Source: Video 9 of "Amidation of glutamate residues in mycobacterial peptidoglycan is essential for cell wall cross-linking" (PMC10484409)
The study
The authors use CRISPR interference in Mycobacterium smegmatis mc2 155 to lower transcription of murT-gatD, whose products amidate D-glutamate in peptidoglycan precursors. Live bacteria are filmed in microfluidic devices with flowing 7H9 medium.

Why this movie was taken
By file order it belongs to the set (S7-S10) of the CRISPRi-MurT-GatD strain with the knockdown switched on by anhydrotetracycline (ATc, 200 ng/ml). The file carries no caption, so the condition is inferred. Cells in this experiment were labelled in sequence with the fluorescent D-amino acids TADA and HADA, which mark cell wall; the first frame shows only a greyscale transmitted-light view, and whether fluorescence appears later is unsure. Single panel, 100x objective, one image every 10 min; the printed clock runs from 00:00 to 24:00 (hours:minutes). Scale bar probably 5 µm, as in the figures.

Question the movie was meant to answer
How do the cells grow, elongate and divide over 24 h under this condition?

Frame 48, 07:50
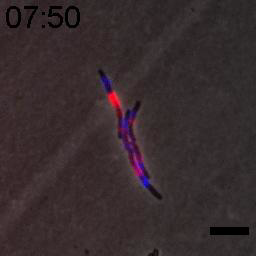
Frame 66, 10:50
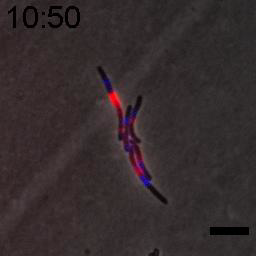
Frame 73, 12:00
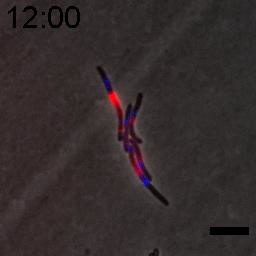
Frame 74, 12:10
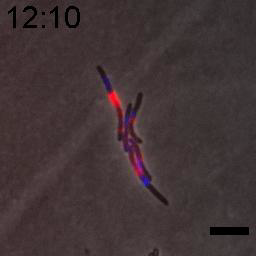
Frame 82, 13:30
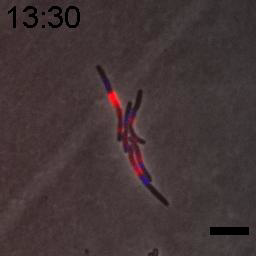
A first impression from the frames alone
Two daughters of one mother end differently: one keeps adding wall at a pole, the other's outer pole arrests. The frames show the lower sister's outer pole slowing after about 07:50 and gaining almost nothing after 12:00. The free tip of its upper daughter keeps advancing at roughly 0.15-0.2 µm per hour until 23:30. Both daughters came from one cytoplasm, so they should have begun with similar concentrations of MurT-GatD and precursor. Simple even dilution of a soluble enzyme therefore does not readily predict opposite fates. Inference: a pole-bound factor may differ, such as the elongation machinery or wall state at a pole that had grown very fast, or the compartments may have been sealed by a septum long before separation and then diverged. The earlier notes explain the split by unequal dilution and do not discuss this sibling constraint.

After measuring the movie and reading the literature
One sister cell stops growing, the other continues
In one pair of sister bacteria with a cell-wall enzyme turned down, one sister stopped lengthening at both ends by about 15 hours, while the other kept slowly adding wall at one end until about 23.5 hours.

First, the limits. No cause was tested: enzyme, septum and pole proteins are not imaged. The clean case is one sibling pair. Single poles in the two uninduced movies could be followed only to about 12 h, before the arrest window.

The cells are Mycobacterium smegmatis with murT-gatD turned down; the supplement confirms the condition. Mycobacteria lengthen at their tips, so early-labelled wall stays put while unlabelled caps extend.

The observation holds. The lower daughter's outer pole slows from 0.55 µm/h to 0.05 by frames 73-89, then to zero. Its sister's free tip continues at 0.13-0.17 µm/h. Drift is small. The sister's opposite pole does not retreat, so this is growth and not sliding.

Following every pole changes the picture. The lower daughter's inner pole also stops, so the whole cell is arrested. The upper sister stops at both ends, with a noisy inner pole late. The companion's upper daughter grows at both ends. So 2 of 5 cells stop completely. Yet the surviving daughter has one moving and one nearly still pole, so poles also differ within one cell. A long new-pole lag may contribute.

The first reader argued that shared cytoplasm makes even dilution a poor explanation. For this pair, approximate lengths agree: the arrested daughter lengthened about 1.36-fold, the growing one about 1.6-fold. This assumes equal starting levels. Label near the division site by frames 44-50 allows, but does not prove, sealing before visible separation at about 46-48.

Previous pole speed does not predict arrest. In Video_10 the slower outer pole stops while the faster sister's continues at 0.12; in Video_7 and Video_8 both outer poles grow. A difference between sisters therefore repeats in 1 of 3 other induced movies, and less cleanly, since that pole was slow from the start. Against steady run-down, some induced poles speed up late (0.09 to 0.25 and 0.08 to 0.26 µm/h). Four of four uninduced outer poles extend at 0.3-1.1 µm/h while trackable, and those colonies keep expanding.

The paper reports slower average polar elongation and diffuse PknB in a subpopulation, with no sibling comparison. The nearest opened precedent is dimmer old poles in PlrA-depleted cells; unequal sisters are well known.

Verdict: a real divergence in one pair, a new case of a known kind. Variable cell-by-cell arrest with an added pole difference is the best account, at about even odds. Tagged enzyme, PknB and Wag31 with a septum marker in many sibling pairs would decide.

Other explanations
1. Pole-bound factor tied to high previous pole speed (first reader). For: the fastest pole here (0.55) stops and slower ones persist. Against: in Video_10 the slower outer pole (0.028) stops and the faster (0.171) persists; Video_7 top (0.45) still grows at 0.10-0.16; Video_8 poles (0.31-0.35) persist. As a rule: 0.1. Another pole-bound difference: 0.25, supported by the upper daughter's unequal poles, untested.

2. Even dilution from an equal start. Approximate lengths: lower daughter 7.0 to 9.5 µm (1.36-fold) and stopped; upper daughter 4.6 to 7.5 µm (1.6-fold) and growing. This runs the wrong way, but is one pair and assumes equal start and no residual synthesis. 0.1. Unequal enzyme at birth, or noise near a threshold, is untested and compatible with the best explanation.

3. Sliding or drift: excluded for this pair, under 0.05.

4. Light or label damage: labelled uninduced poles grow at 0.32-1.1 µm/h to about 12 h, so not general; damage to a single cell remains possible, 0.1.

5. Crowding: the arrested outer poles point into open space; under 0.05 for them. It may affect inner poles.

These overlap and are not exclusive.

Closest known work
Nearest opened: PMC9836265 (passages). In PlrA-depleted M. smegmatis, the old pole in V-snapping cells was often dimmer by HADA than the new pole, with abnormally bright Wag31 foci at dim old poles. Same: after loss of an essential growth factor the old pole can be the less active one. Different: still images, another gene, no siblings followed. Left as new: time-resolved arrest of both poles of one sibling while the other grows, in one pair under MurT-GatD depletion.

PMC6978421 (passages opened): new poles lag, for variable times, then take off. Same: unequal poles in one cell. Different: not depleted; old poles keep growing.

PMC9678360, PMC5871693, PMC5506092 (not opened, abstracts only): asymmetric growth makes mycobacterial sisters unequal.

PMC10484409 (source, passages opened): average slowing only.

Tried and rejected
Sliding, drift and duplicate frames. 'Fast pole arrests' as a rule. Arrest of the outer pole only: the inner pole stops too. HADA edge of the free tip as a number: too noisy. Companion's lower tip as a second arrest: near-stall at 0.031, then a sudden jump at frames 97-99 beside a neighbour and 0.156 after. Companion's lower inner-pole tracker fails after frame 107. Video_10 inner pole is too unclear to call that cell wholly arrested. Control poles after about frame 75 are lost by the tracker. Whether the upper daughter itself divided late was not settled; a pale line appears on its long axis.

